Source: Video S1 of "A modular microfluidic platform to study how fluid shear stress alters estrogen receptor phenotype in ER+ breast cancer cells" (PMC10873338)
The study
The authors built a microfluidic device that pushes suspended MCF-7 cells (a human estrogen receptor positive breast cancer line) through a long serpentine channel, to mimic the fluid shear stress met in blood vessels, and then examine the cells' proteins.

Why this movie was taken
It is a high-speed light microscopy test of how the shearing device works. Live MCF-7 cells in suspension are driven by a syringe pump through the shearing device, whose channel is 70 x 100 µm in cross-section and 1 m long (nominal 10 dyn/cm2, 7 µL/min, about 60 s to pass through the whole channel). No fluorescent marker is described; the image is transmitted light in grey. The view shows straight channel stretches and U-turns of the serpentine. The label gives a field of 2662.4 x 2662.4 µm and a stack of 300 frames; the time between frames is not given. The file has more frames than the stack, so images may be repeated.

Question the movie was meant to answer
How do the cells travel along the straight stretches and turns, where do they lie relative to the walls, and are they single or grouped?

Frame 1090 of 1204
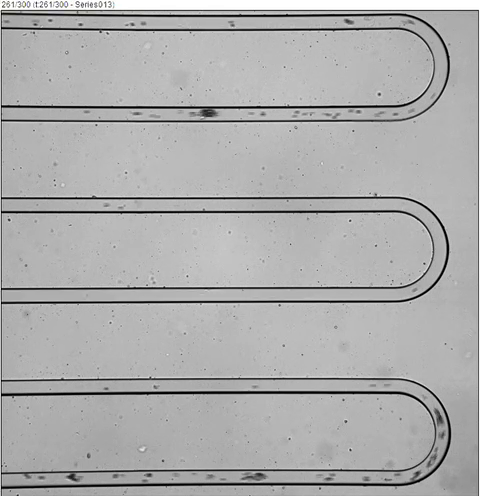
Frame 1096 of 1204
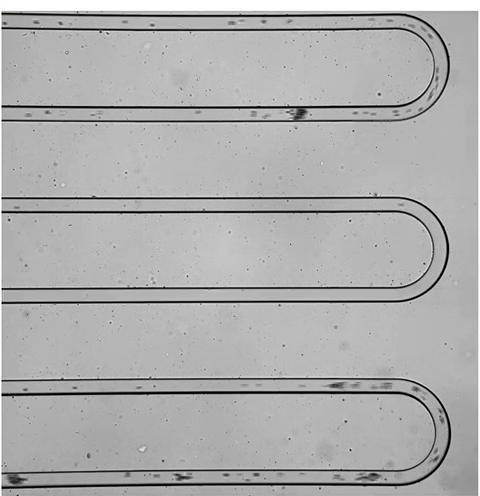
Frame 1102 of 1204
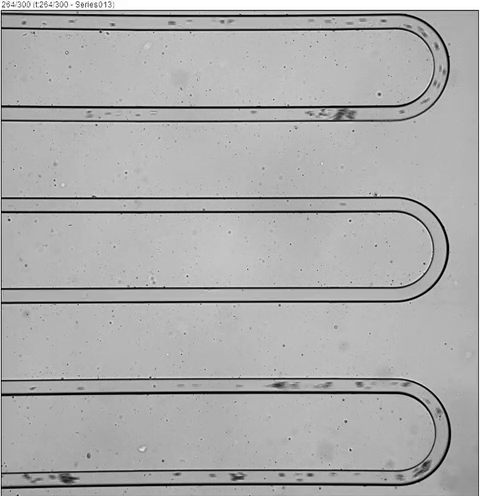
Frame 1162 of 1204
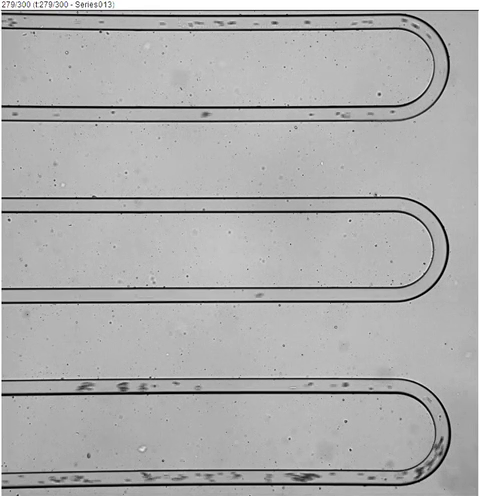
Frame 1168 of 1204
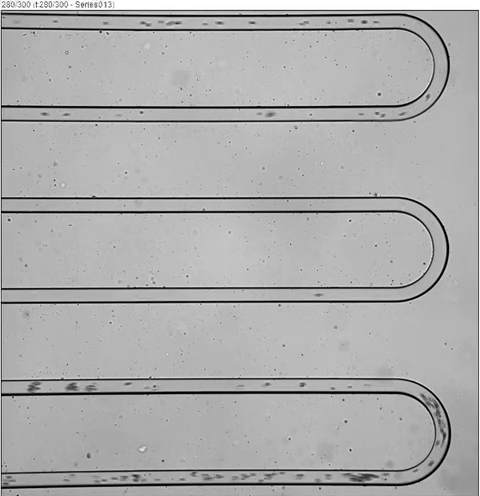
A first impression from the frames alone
A fast group loses its speed on reaching a slow, nearly lumen-spanning mass. Seen: the group behind the mass covers about 310-320 µm per stack image against about 255 for the mass and almost closes a gap of some 130 µm. It does not pass; its cells stay at the rear at first, then appear to trail by about 200 µm. Elsewhere (172-226, 994-1015) fast bodies pass slow ones without slowing, so this may be a real interaction. Known from capillaries: a slow white cell can collect a train of red cells behind it. Inference: a body blocking most of the cross-section may impose its pace on followers without adhesion, making short-lived trains with altered shear. Identity of the followers is less secure during the bend passage.

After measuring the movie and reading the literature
Some fast cells stall behind slow clumps
When faster cancer cells catch up with a slow clump in a narrow channel, 4 of the 6 that could be followed stopped gaining or fell back and 2 passed, but some cells also fail to pass single slow cells, so the clump is not shown to be special.

Tests that went against the claim come first. At one of four masses with resolvable followers (loop 1, frames 346-382) both followers passed with little delay. In a tracking control, fast single cells failed to pass slow single cells in 12 of 32 expected overtakes. Stalling at masses, 4 of 6 followers, cannot be told from that rate (Fisher p = 0.22). The test the claim most needs, automatic counting of outcomes at masses, failed because followers merge into the dark mass. Non-adhesive beads and the original 300-image stack were not available.

At the reported mass the first reader's speeds hold: about 255 µm per image for the mass, 300-350 for the cells behind. In straightened, co-moving strips the mass is not a fixed plug. It loosens at the bend; a dark clump leaves its front at 311-394 µm per image, and one grey fast cell also appears ahead. About three sharp cells come off its rear and fall back, having been slow from the start. The two leading pairs lose their identity in the bend. What remains is this: the lane ahead is nearly empty in images 269-274, when the first pair should have emerged, and a single follower, tracked round the bend, reaches the rear on the straight limb and gains nothing more. A slow single cell shares the pace and the bend speed-up of the mass, so pump and timing changes do not explain it.

Stalling repeats in this movie. In the bottom loop (1102-1135) a grey follower closes from 27 to 10 px, waits about three images, then falls back to 27 px. In the top loop (241-298) two followers close in and recede, with identity through the merges judged by eye. So 4 of 6 followers, at 3 of 4 masses picked by eye, did not pass.

Seen: stalls, reversals and passes. Untested: their cause. Focus changes hint at a move to a slower layer. Adhesion is possible for the follower that stayed, less so for the three that receded. More cells lie behind than ahead of 22 of 27 masses, but this is present from entry, shedding would give the same sign, and the tracks are not independent.

The paper reports none of this; it cites the movie for central, mostly single cells and roughly uniform velocity. Simulations already show slow red cells that hold up followers and pairs that pass, swap or are captured. What is left is a small, mixed set of such encounters in a tumour cell experiment, useful as a caution about assuming one shear history for every cell.

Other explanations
(1) Size-dependent blocking: a mass filling most of the lumen imposes its pace (about 0.2). Three masses fit; the fourth does not, and no excess over single-cell encounters is shown. (2) Adhesive capture (about 0.15). MCF-7 cells stick together and the authors broke up aggregates; C may stay on as the rear arm. Against: three of the four stalled followers recede again. (3) Identity error, the trailing cells always slow (about 0.1 as the whole account). True for the shed cells, possible for A and B; does not explain C or the empty lane. (4) Bend, pump or frame artefact (under 0.05): the slow reference cell shares the bend speed-up; C stalls on the straight limb; repeated images were excluded.

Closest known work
Nearest: PMC5937607 (opened), simulation of slow, stiff malaria-infected red cells in 10 µm vessels: healthy cells slow, form trains, crowd upstream and leave a void downstream; at high hematocrit they are pushed past. Same: both stalling and passing behind a slow body. PMC10807000 (opened): simulated soft particle pairs with capture, scatter, swap and pass outcomes; same set of outcomes, but two equal-sized single particles in inertial flow. PMC5511268 (opened): simulated bolus-flow capture of 1 µm particles between red cells. The leukocyte train is established knowledge, not found as an open paper. Left as new: only that mixed outcomes are seen in an experiment with MCF-7 cells behind MCF-7 clumps; searches 20, 26 and 32 found no such measurement.

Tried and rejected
Universal blocking by a mass: rejected, 2 of 6 followers pass and fast material leaves the front of the reported mass. Specificity to masses: not shown (4/6 against 12/32, p = 0.22). Whole trailing group as ex-followers: rejected, several are shed. Pure pass-through at the reported mass: rejected for C and, by the empty lane, for A. Automatic counting at masses: failed, followers merge. Splitting the single-cell control by a nearby dense mass: flag positive in 0 of 32, not validated, so not used. Dense crowd at 730-802: not resolvable. Behind/ahead asymmetry: 22 of 27 late and 21 of 27 early, so it is present from entry and does not show collection in view; small clumps show 0.34-0.43. Frame or pump artefact: rejected.

